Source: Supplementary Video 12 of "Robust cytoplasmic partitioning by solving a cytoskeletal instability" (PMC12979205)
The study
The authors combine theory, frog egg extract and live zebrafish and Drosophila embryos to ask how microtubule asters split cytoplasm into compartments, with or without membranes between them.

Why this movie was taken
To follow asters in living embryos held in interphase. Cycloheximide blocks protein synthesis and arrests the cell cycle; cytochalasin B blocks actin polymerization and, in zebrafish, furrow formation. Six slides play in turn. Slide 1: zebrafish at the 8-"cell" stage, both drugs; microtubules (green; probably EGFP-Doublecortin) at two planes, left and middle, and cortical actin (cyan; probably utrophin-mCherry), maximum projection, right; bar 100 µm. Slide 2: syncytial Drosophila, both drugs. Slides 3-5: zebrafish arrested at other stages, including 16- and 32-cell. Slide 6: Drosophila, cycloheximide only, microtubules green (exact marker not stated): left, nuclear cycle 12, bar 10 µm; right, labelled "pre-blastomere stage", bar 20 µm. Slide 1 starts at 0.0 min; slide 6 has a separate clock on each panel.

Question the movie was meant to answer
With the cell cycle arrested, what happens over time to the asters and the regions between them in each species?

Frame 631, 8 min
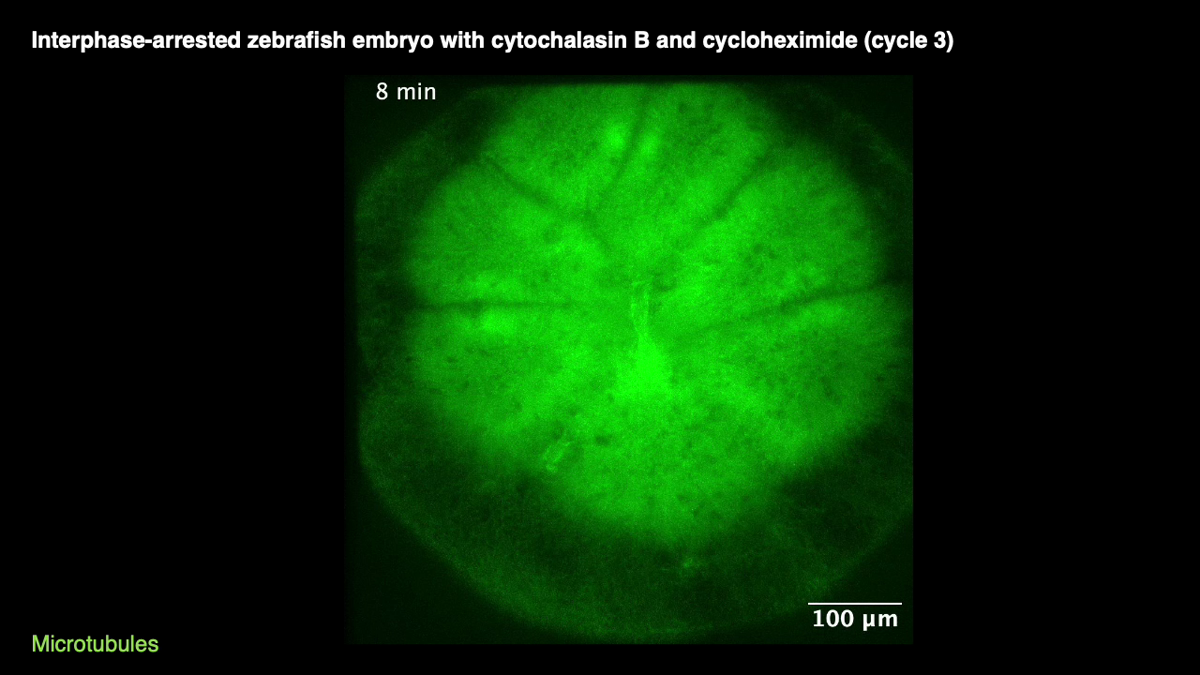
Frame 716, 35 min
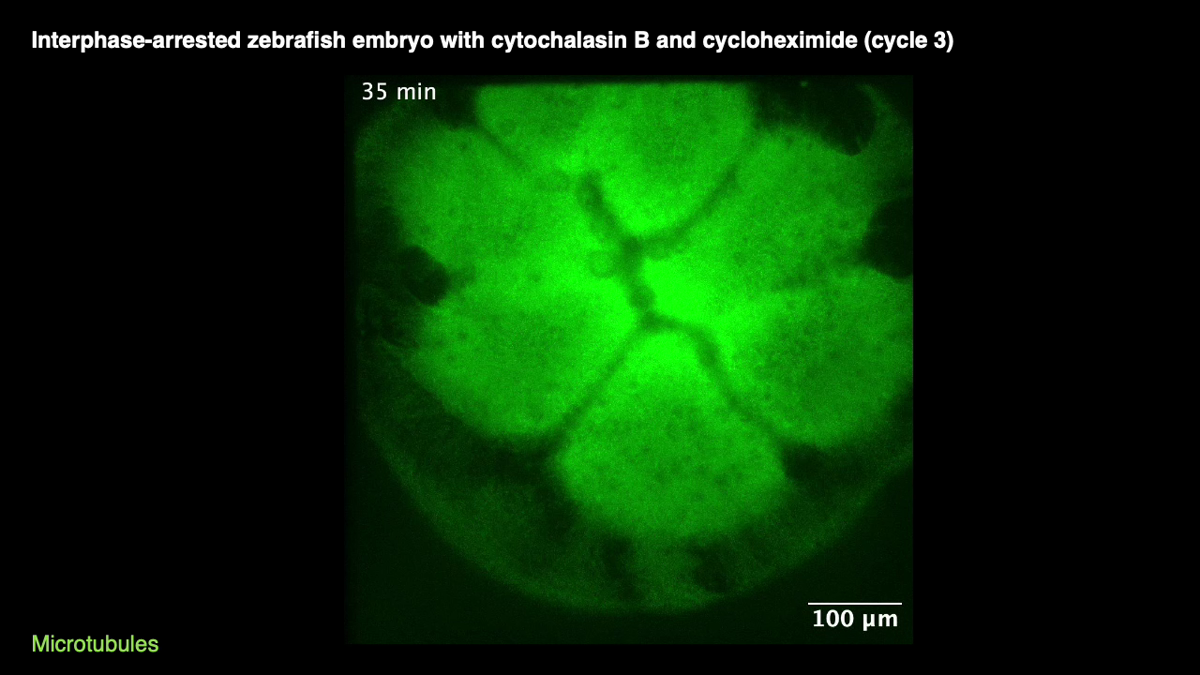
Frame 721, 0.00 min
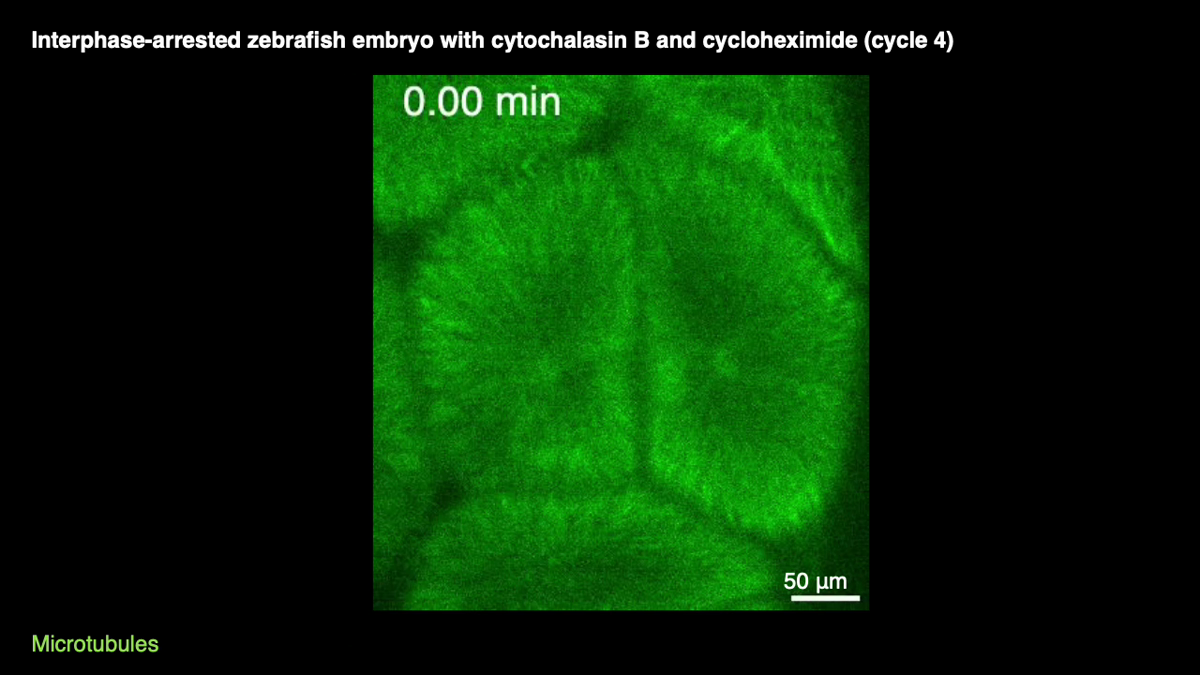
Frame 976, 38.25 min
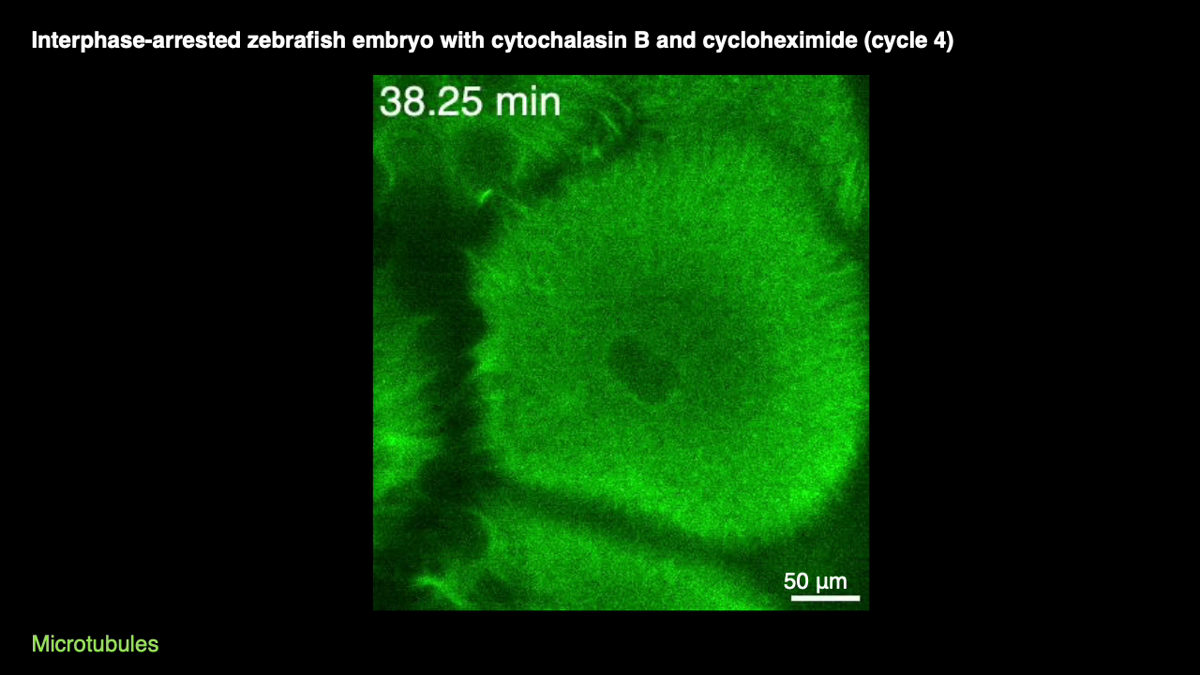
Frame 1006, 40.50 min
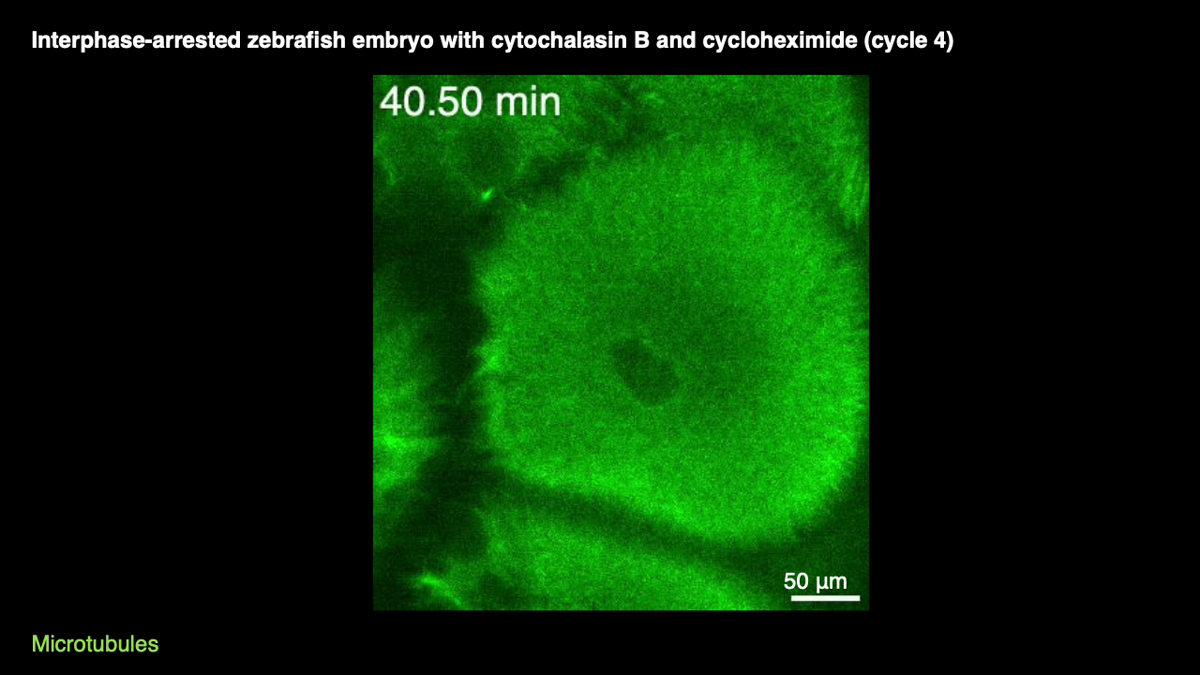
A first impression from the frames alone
An outer border blurs and then re-forms as a broad, dark band without any visible mitosis. While the central border is lost, the lower border fades at about 6-13 min (weak at 11.25 min), then is clear again by 20-27 min and stays wide. If local invasion were irreversible once begun, a breached border should be lost. Recovery during interphase arrest suggests that borders can be rebuilt by renewed pruning, by cytoplasm retracting, or by a structure that persisted unseen. Focal drift could also hide and restore the band.

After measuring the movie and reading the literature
A faded border between microtubule asters darkens again
In one drug-arrested zebrafish embryo, the dark seam between neighbouring microtubule asters faded for a few minutes and then reopened from one end as a shifted and later wider band; since only one plane was filmed, whether it was lost and rebuilt, or only out of view, is untested.

When the cell cycle is stopped, neighbouring asters in early zebrafish cytoplasm can lose the dark, microtubule-poor seam between them. In this 16-cell embryo one outer seam fades and comes back without a visible mitosis. The decisive test, a z-stack or a membrane marker in this embryo, does not exist in the published material, so the cause stays inferred and the count is one seam in one embryo.

What is seen: the seam's right part falls from a contrast of 0.21 to 0.04 at 11.25 min, indistinguishable from aster interior, and climbs to 0.30 by 20.25 min; the left part, weak from the start, is undetectable in the six images from 6.75 to 18 min. The right part is lost in one image only, and distinct images are 2.25 min apart. The seam does not return everywhere at once. It opens at a corner on the right and spans the field by about 25 min, up to 37 µm from the old seam. The one central seam, across which nuclei met, does not return.

No full fade and return was found in five other arrested zebrafish sequences, three judged by eye. Two of five show the second half. In slide 1, a seam at the 30 µm plane is within noise and then reaches 0.41-0.50, while the 90 µm plane shows it at 0.50-0.58 at those frames. In the droplet embryo a seam appears around the time droplets enter or change cross-section. So appearance in one plane does not show that a seam was built.

I favour a seam that survived at another depth and was brought back into view as domains drew back or tilted (about 55%). Left-side dark area grows about 25-fold from 11 min. Against this, fine sharpness is flat, nuclei stay in view, the right-hand dark corner shrinks, the left edge is measurable only after the return began, and the deep seam in slide 1 weakens to 0.25. Mixing followed by in-plane separation is about 25%, renewed pruning about 12%, pure focus change about 8%.

The nearest paper opened, PMC12916326, reports late contraction of cytoplasm in interphase-arrested zebrafish; the preceding fade and the directional return are what remain. The source prints the same fade and return in Extended Data Fig. 10a without comment, and a referee remarked that some asters 'rather separate'. My literature searches were limited.

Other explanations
1. True partial invasion, then separation in the same plane by retraction, without renewed pruning (about 25%). For: the left part goes first and longest; by eye, bright fibres cross the old line at 6.75-9 min; reopening starts at an open end. Against: no nucleus is seen to cross, and mixing is untested.
2. Border rebuilt by renewed pruning between asters (about 12%). For: the returned band is darker than before (0.30-0.35 versus 0.21) and radial microtubules end on it. Against: it starts at the free edge, off the old line; the one central border is not rebuilt. Untested.
3. Pure focus change with no biology (about 8%). For: points 1, 2, 5, 6 above. Against: segments fade at different times, fine sharpness is flat, the left gap grows progressively. A tilt might still do it.
4. Display change, bleaching or splices: rejected; mean intensity 120-133 and similar change per step.

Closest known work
Nearest: PMC12916326 (opened, passages). Zebrafish arrested in interphase with cycloheximide show overall contraction of band and cytoplasm from 20 min at 5.5 ± 2.6 µm/min, with slight ingression at the band ends. Same: late drawing-back in interphase arrest. Differs: first division, actin band present, no border that fades first. Left as new: the fade before, and the directional return in a cytochalasin-treated embryo, in 1 border.
PMC12979205 (source, opened): prints the fade and return without comment or measurement.
PMC13640693 (opened, passages; preprint): a cytoskeleton-poor gap widens between asters in extract and medaka. Differs: normal division, needs actin, no loss and return.
PMC12516129, PMC5207775, PMC10911390, PMC10627822: search openings only; none mentions a border lost and regained in interphase.

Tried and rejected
A first contrast map with a fixed late-border line mis-tracked the early border; used only late. A narrow-flank filter failed on the wide late band, going negative at 38-43 min; replaced in a check. Nuclear area as a depth gauge was too noisy. The left-edge tracker found no edge before about 20 min. In the droplet movie the tracker jumps in x before frame 214, meaning no border found, and at some later rows too. Not run: flow measurement of the two flanks, which might separate retraction from depth change.

